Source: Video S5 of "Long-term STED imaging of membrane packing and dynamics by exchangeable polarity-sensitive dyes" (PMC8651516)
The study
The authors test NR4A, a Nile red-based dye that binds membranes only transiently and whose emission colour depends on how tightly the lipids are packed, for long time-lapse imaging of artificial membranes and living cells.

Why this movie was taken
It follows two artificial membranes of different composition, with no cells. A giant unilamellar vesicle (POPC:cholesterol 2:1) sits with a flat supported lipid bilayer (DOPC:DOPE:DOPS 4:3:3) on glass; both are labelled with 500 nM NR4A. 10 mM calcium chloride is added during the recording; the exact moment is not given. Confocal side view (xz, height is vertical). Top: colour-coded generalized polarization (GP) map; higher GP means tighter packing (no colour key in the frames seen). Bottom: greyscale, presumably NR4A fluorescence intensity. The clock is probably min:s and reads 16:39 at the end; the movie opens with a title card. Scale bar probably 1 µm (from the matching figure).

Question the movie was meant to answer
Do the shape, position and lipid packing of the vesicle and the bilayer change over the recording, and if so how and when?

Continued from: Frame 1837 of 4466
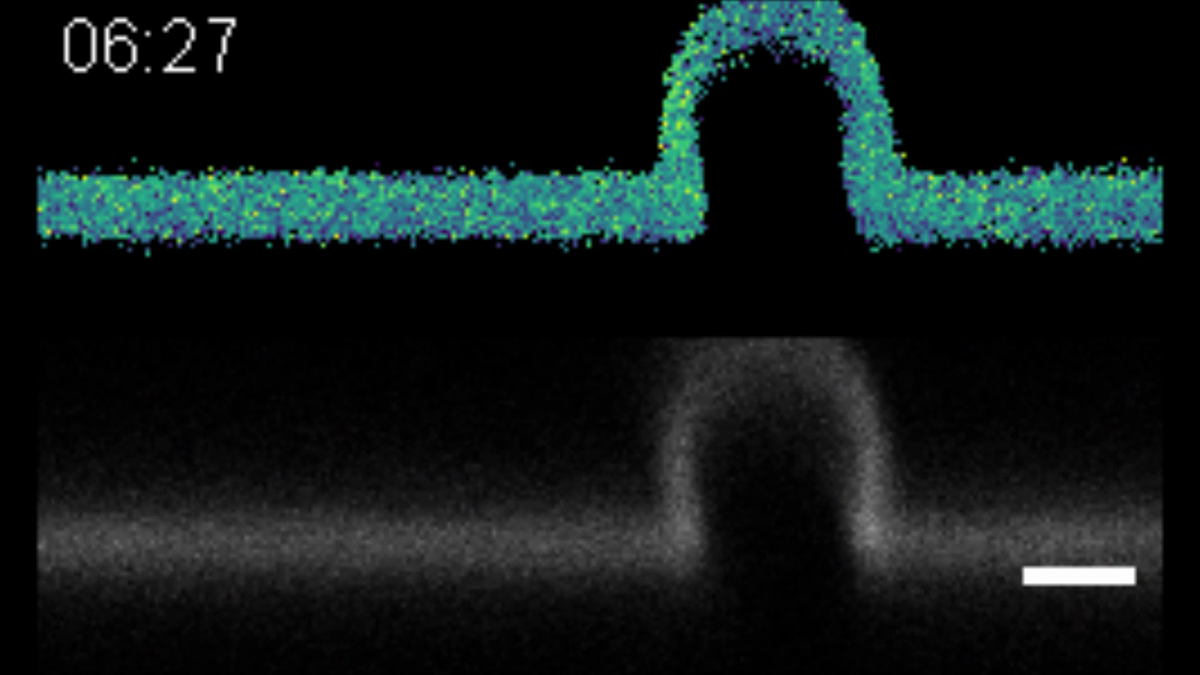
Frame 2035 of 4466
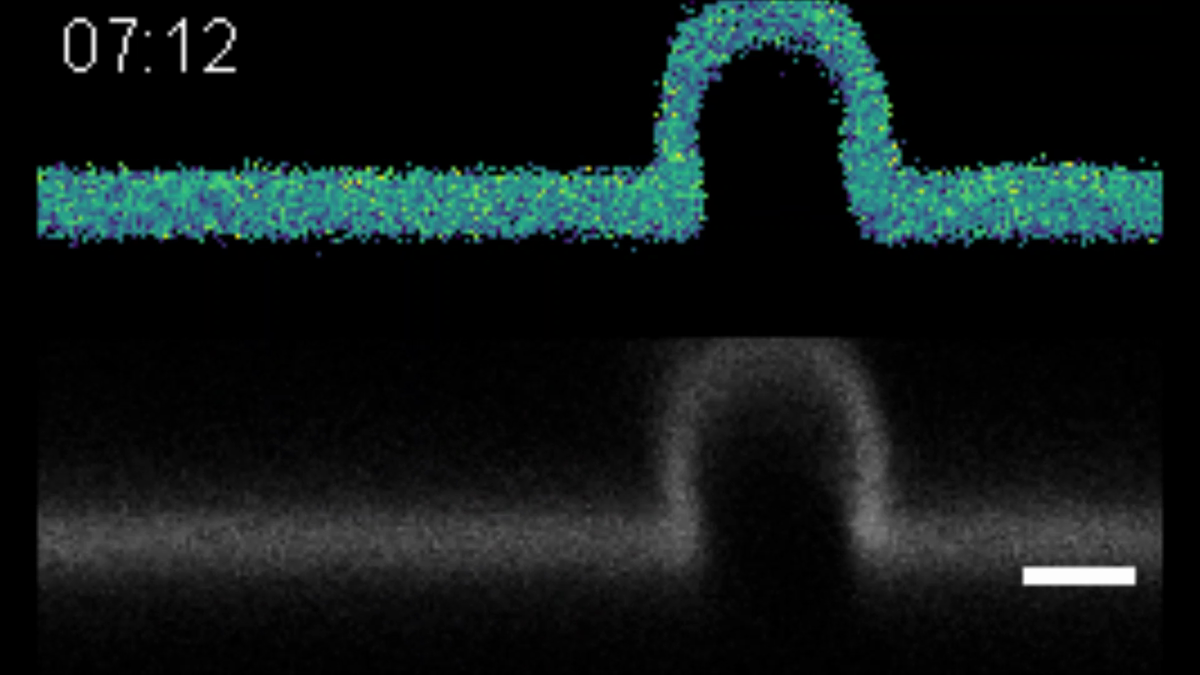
The fused dome holds its shape for another 45 seconds, so its trapped water is still not draining measurably and the neck is not healing; any further widening is only a few hundredths of a micrometre. The dome's inner crown keeps its distance from the bilayer. The clear gap of the neck is now nearly 1.4 µm, and because blur narrows it, the opening measured between the brightest lines of the feet is roughly 1.8 µm.

The walls also stay nearly upright, without the broad swaying of the docked vesicle. A wide base continuous with the glass-bound bilayer probably restrains the dome far better than the earlier mobile contact did.

NR4A still reports closely matching GP in dome and bilayer. The higher reading on one wall at 06:27 is gone by 06:34, partly reappears at 06:49 and is absent at 07:12, which gives no support for lasting lipid separation.

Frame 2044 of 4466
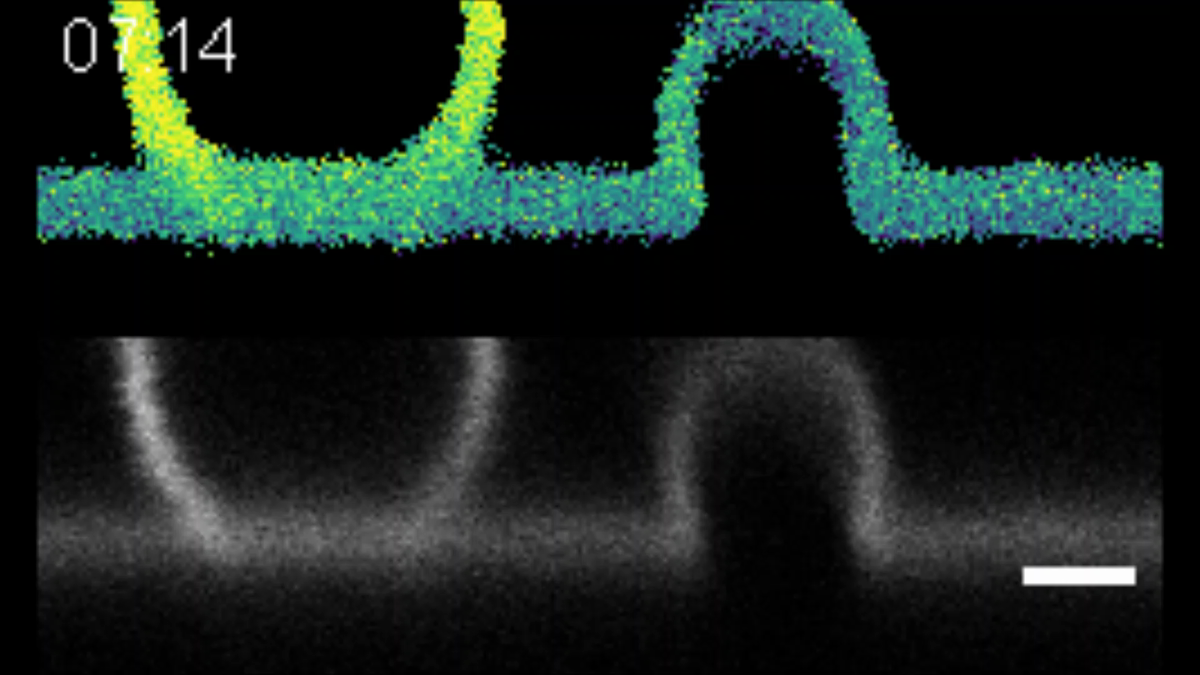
A second, intact vesicle has arrived on the bilayer beside the fused dome, landing or drifting into the imaging plane between scans about two seconds apart. NR4A reports clearly higher GP in its walls than in the bilayer or dome, so it has not yet mixed its lipids extensively. It therefore acts as a built-in control: the same dye and bathing solution still give a high reading in an unfused vesicle, which strengthens the view that the first vesicle lost packing through lipid exchange, not through dye or detection drift.

The newcomer is roughly 3 µm wide and meets the bilayer over a broad, nearly flat base, so it is probably deformable and adhering. GP is intermediate there and lower in one wall near the contact, but overlap of unresolved membranes could explain this as well as early mixing. Its lopsided walls may reflect motion during the scan. The dome is unchanged, so the arrival did not disturb its neck.

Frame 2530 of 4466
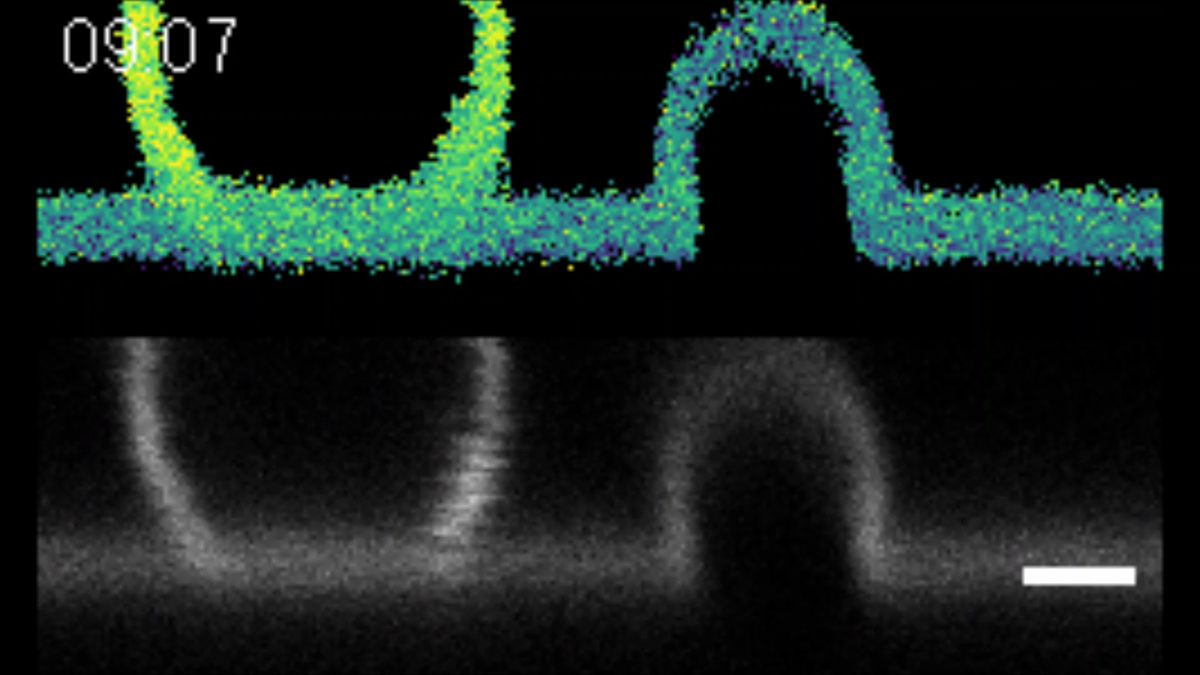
The second vesicle stays docked and unfused for nearly two minutes, so broad contact alone has not been enough to merge it. NR4A still reports clearly higher GP in its walls than in the bilayer or dome, but both walls are slowly loosening: they lose roughly a sixth of their lead while the bilayer stays constant. The first vesicle also drifted down while docked, before its far steeper drop, so slow loss of packing seems to accompany docking without meaning that hemifusion has begun. Limited lipid exchange at the contact, or gradual change of dye within the vesicle, could cause it. GP at the base stays intermediate and steady, which fits unresolved overlap. Starting hemifusion probably depends on a rare local event, so waiting times should vary between vesicles.

The vesicle drifts about 0.1 µm away from the dome, then roughly a quarter of a micrometre toward it, with both walls moving together, so its contact remains mobile. Bright streaks recur on the wall facing the dome, but GP there is no lower in strongly streaked scans, so they need not be looser membrane.

The dome's neck widens slightly further, to just over 1.4 µm; the whole scene's slow fall is focus drift.

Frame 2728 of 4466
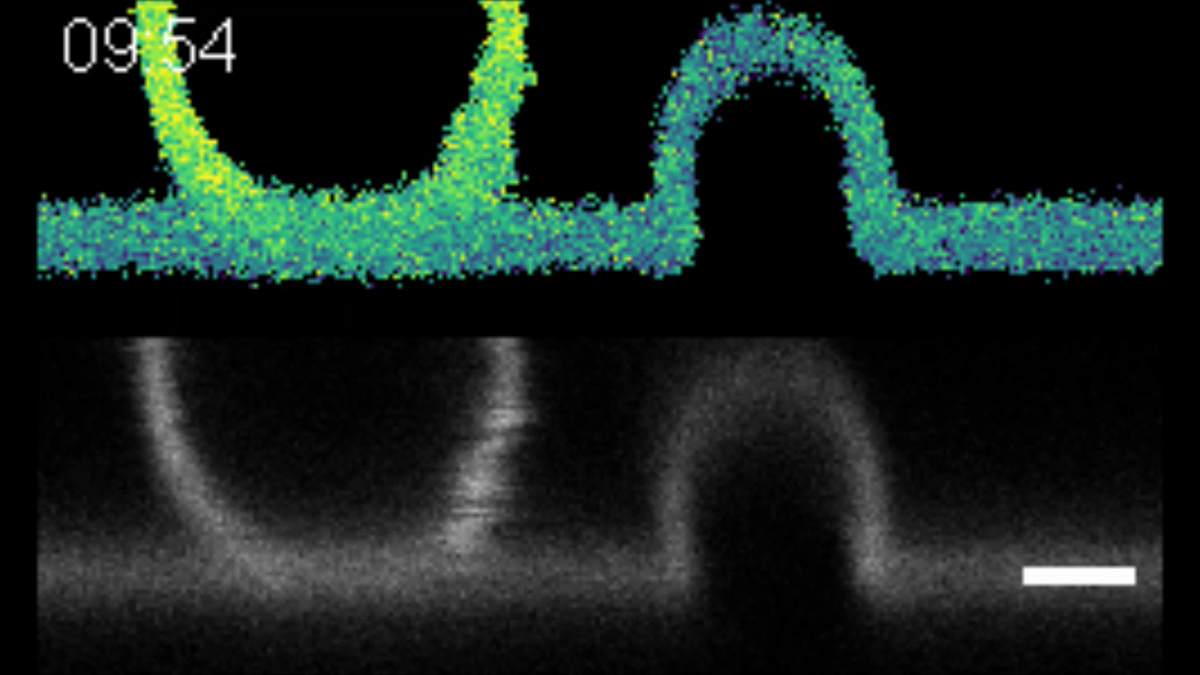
The second vesicle remains docked and unfused, but its lower side has rounded, probably because its membrane is peeling back slightly from the bilayer. Its flat base persists until about 09:22. From 09:30 the wall farther from the dome curves more gradually into the contact, and by 09:54 the apparent contact is a few tenths of a micrometre narrower. The vesicle's width higher up is nearly unchanged, which argues against it simply sliding partly out of the imaging plane. It also shifts slightly toward the dome, its far edge of contact moving most. Weaker adhesion or a tauter membrane could explain the rounding, though slow thermal reshaping of a slack vesicle is also possible.

NR4A still reports high GP in its walls. The slow fall continues, but with no drop like the first vesicle's before opening, so rounding alone is not a reliable sign of hemifusion. The streaks near the dome-facing wall come and go between scans at changing heights, so whatever causes them is mobile.

The fused dome and its neck do not visibly change.

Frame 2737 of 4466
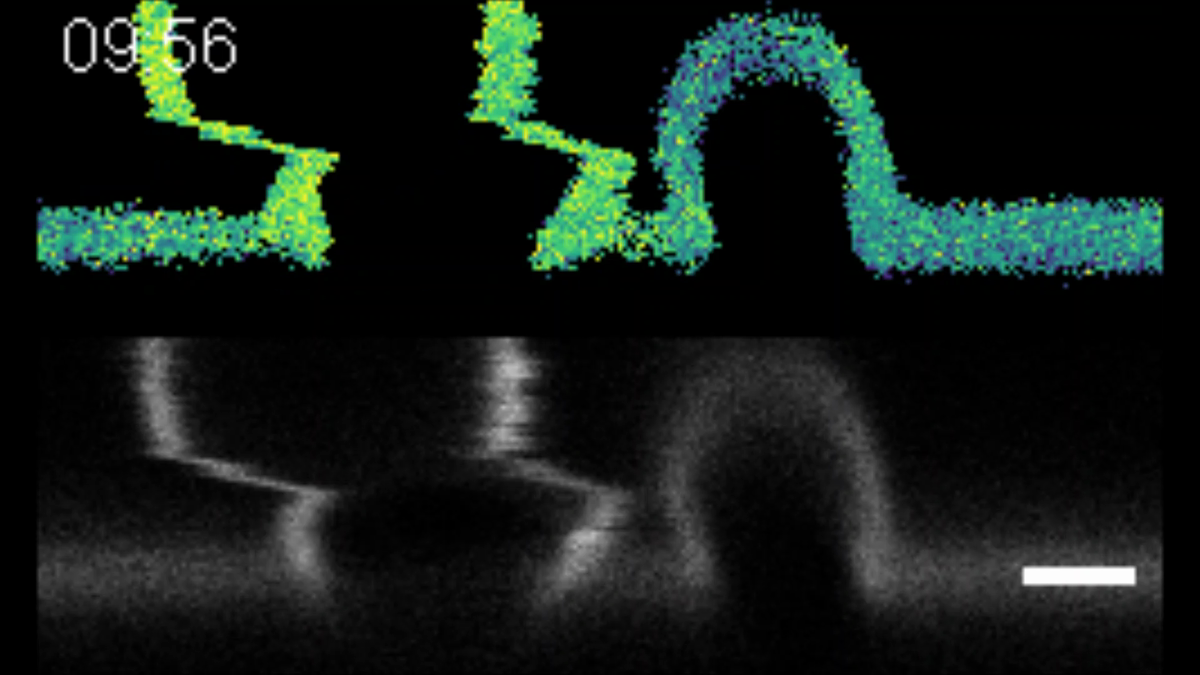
The second vesicle abruptly opens onto the bilayer while its membrane is still tightly packed. Its walls are intact down to about 0.3 µm above the contact at 09:54, but by 09:56 both the vesicle's floor and the bilayer beneath are missing across nearly 2 µm. The feet meet the bilayer at the rim, as in the first fusion, probably forming a neck.

Midway through this scan both walls jump about 1.3 µm toward the dome, so the thin slanted segments are one fast sideways lurch, not folds. The haze of light inside the vesicle vanishes at the same level, so the floor probably broke at the moment of the lurch. The vesicle probably recoiled as its contact broke off-centre, though the lurch could instead have torn it. The dome's nearer foot shifts about 0.2 µm away while the dome stays open.

NR4A still reports high GP down to the feet, after only a slow decline and without the first vesicle's steep drop. Any hemifused stage was therefore too brief or too local to mix lipids widely. GP is already raised in the bilayer for more than a micrometre beyond the feet, falling with distance, so tightly packed lipid is probably flowing out. The rounding before opening may have been part of the lead-up.

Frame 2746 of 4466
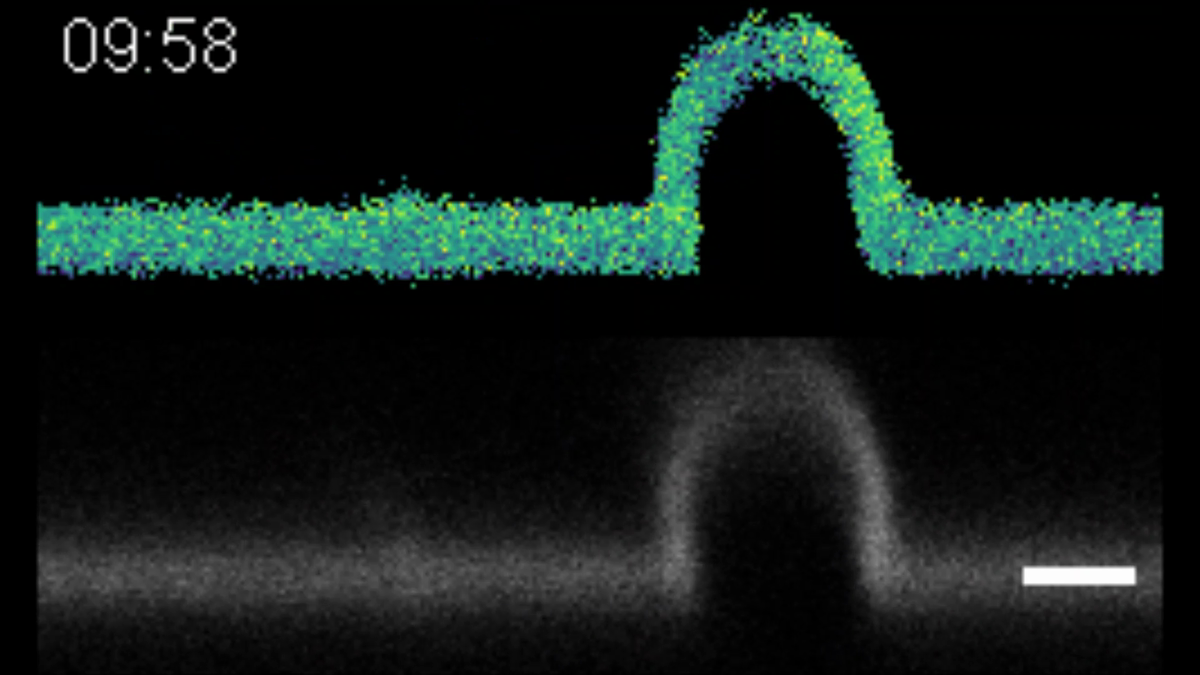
The second vesicle disappears within about two seconds, leaving an unbroken bilayer where it had opened. It probably ruptured and spilled its membrane into the bilayer. NR4A supports this: GP rises along the whole bilayer, most on the side where the vesicle stood and less beyond the dome, and it rises about as much in the dome itself. The rise is far larger than scan-to-scan scatter, about a third of the vesicle's former lead near its site. It extends the outflow that began at the feet in the scan before, as expected if cholesterol-rich lipids are spreading outward. At the 3–4 µm²/s typical of supported bilayers [PMC2852847], diffusion could carry lipid several micrometres in that time. Simple detachment could also let fluid bilayer refill the gap, but would not readily explain the rise.

A low bump within the former opening is probably surplus membrane that the glass-bound bilayer could not hold flat.

Such rapid loss suggests the water escaped through torn walls, so any neck did not stabilise, and the lurch probably marked or caused tearing. The first dome keeps its shape and its nearer foot springs back; its higher GP supports continuity with the bilayer.

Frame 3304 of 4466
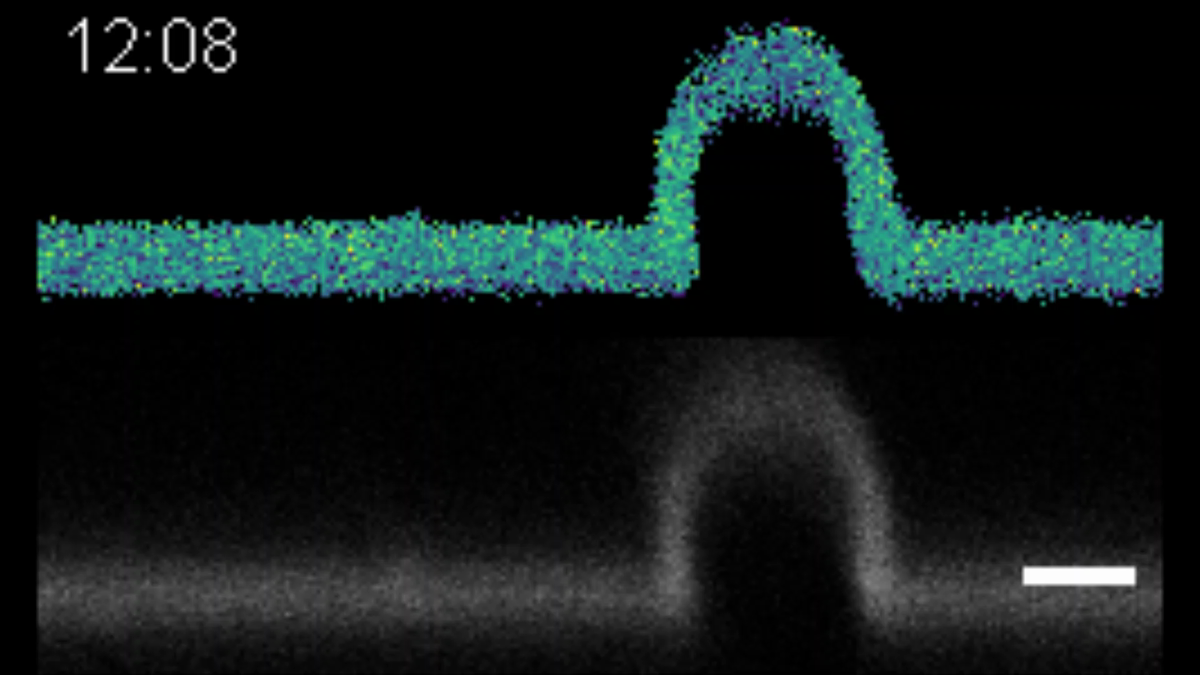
The second vesicle's lipids have probably dispersed into the bilayer. NR4A's raised GP, in both bilayer and dome, roughly halves by 10:00, then fades more slowly and is gone by about 10:13. This decay, fast at first and then slowing, is what lipid spreading across a plane should give as it is diluted beyond this 10 µm field, and it is followed through several scans. It supports rupture over detachment and argues against a lasting change in dye or calcium.

Where the vesicle opened, the small bump stays in the same place for about two minutes and loses roughly a third of its brightness by 12:08. Free membrane should drift in a fluid bilayer, so it is probably a pinned remnant being slowly absorbed or shed.

The dome and its neck hold their shape apart from focus drift, and dome and bilayer again share similar GP. The dome's GP rose and fell along with the bilayer's, as expected if lipids pass through a continuous membrane. Losing its neighbour did not destabilise it.

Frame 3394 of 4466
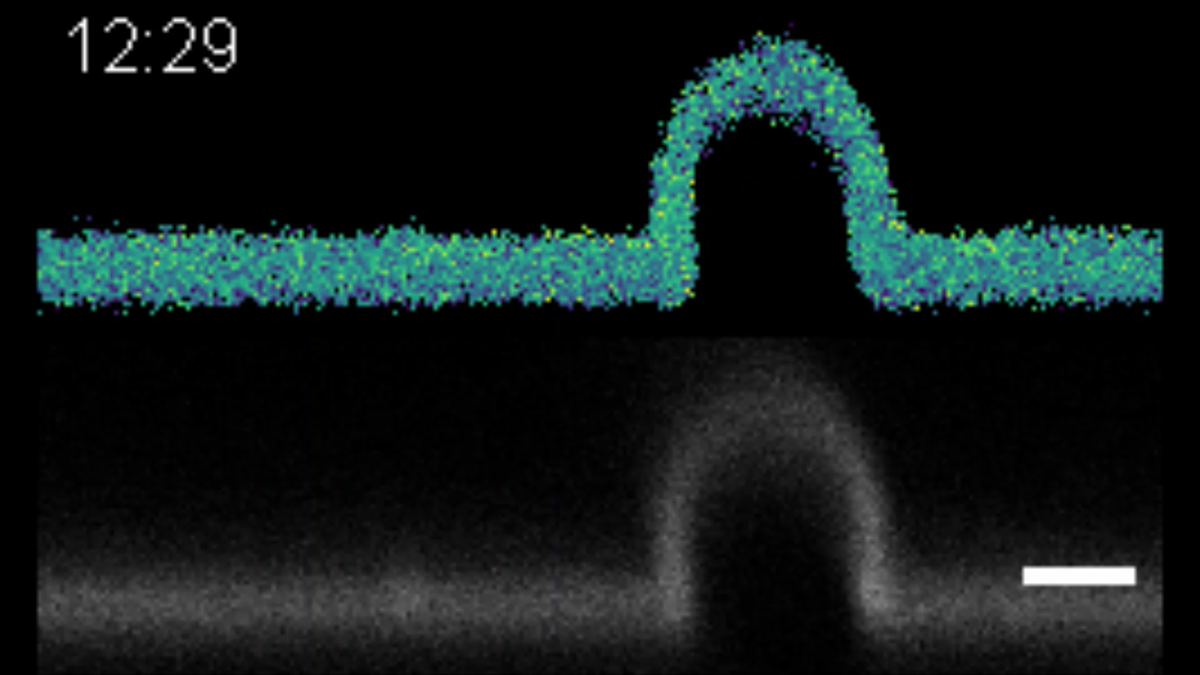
The fused dome and bilayer do not visibly change over these 21 seconds. The whole scene sinks by about 0.1 µm through focus drift, while the dome's crown keeps its height above the bilayer and the neck its width to within scan-to-scan scatter. The trapped water is therefore still not measurably draining, more than ten minutes after the dome opened.

The small remnant where the second vesicle ruptured stays at the same spot, faint and flickering but not clearly shrinking. This supports pinning, perhaps at a defect on the glass or a patch of adhesion, and means any absorption into the bilayer is now too slow to see here. NR4A reports about the same GP in the remnant as in the bilayer around it. Its lipids may have exchanged with the bilayer through a fluid connection, but it is too small to separate from the bilayer's own signal, so an isolated, more tightly packed scrap cannot be excluded.

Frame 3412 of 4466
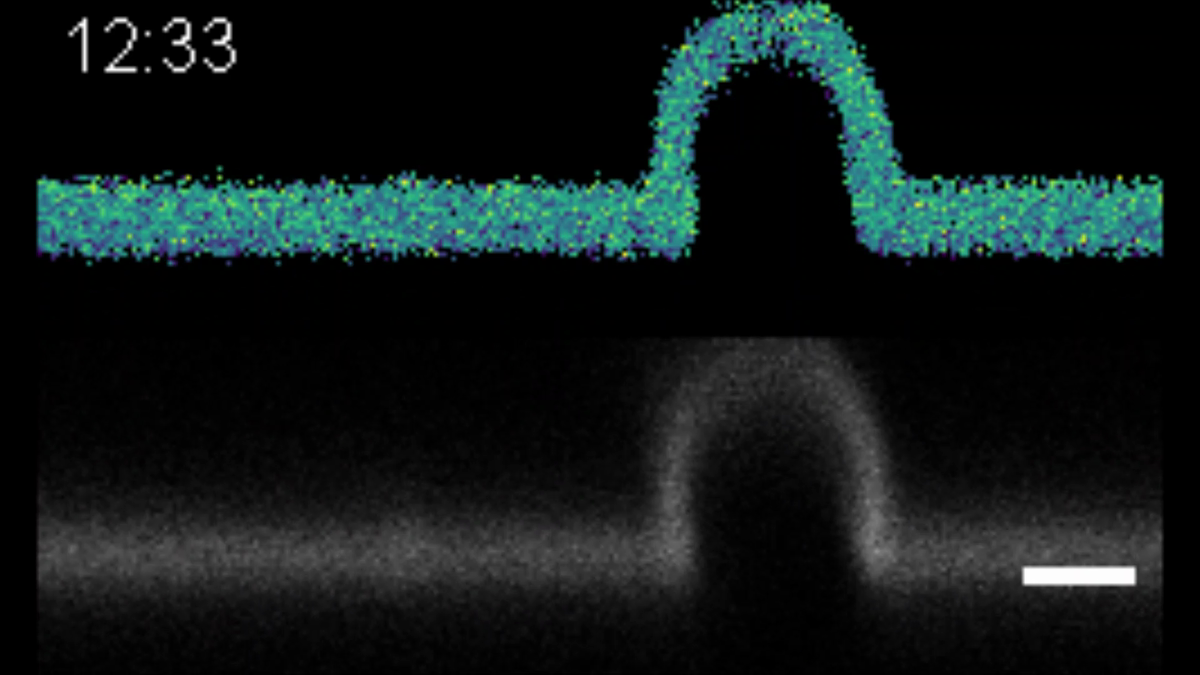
The fused dome and bilayer are unchanged. The whole scene rises about 0.45 µm between 12:29 and 12:33, much like the jump near 06:24, and glass-bound lipid cannot lift that far as a flat sheet, so this is another focus correction rather than swelling or detachment.

At 12:31 the dome looks roughly 0.2 µm shorter, but the bilayer's band is thinner in the same scan. That thickness is set by optical blur, not by the membrane, so the refocus probably happened mid-scan and squeezed the image. By 12:33 the crown is back at its former height above the bilayer. Real drainage would not reverse within two seconds, so the water still appears trapped. The neck keeps its width throughout.

The remnant of the second vesicle stays at its spot, still faint, which fits pinning. NR4A reports matching GP in dome and bilayer before and after the shift, so packing is steady and the readout tolerates refocusing.

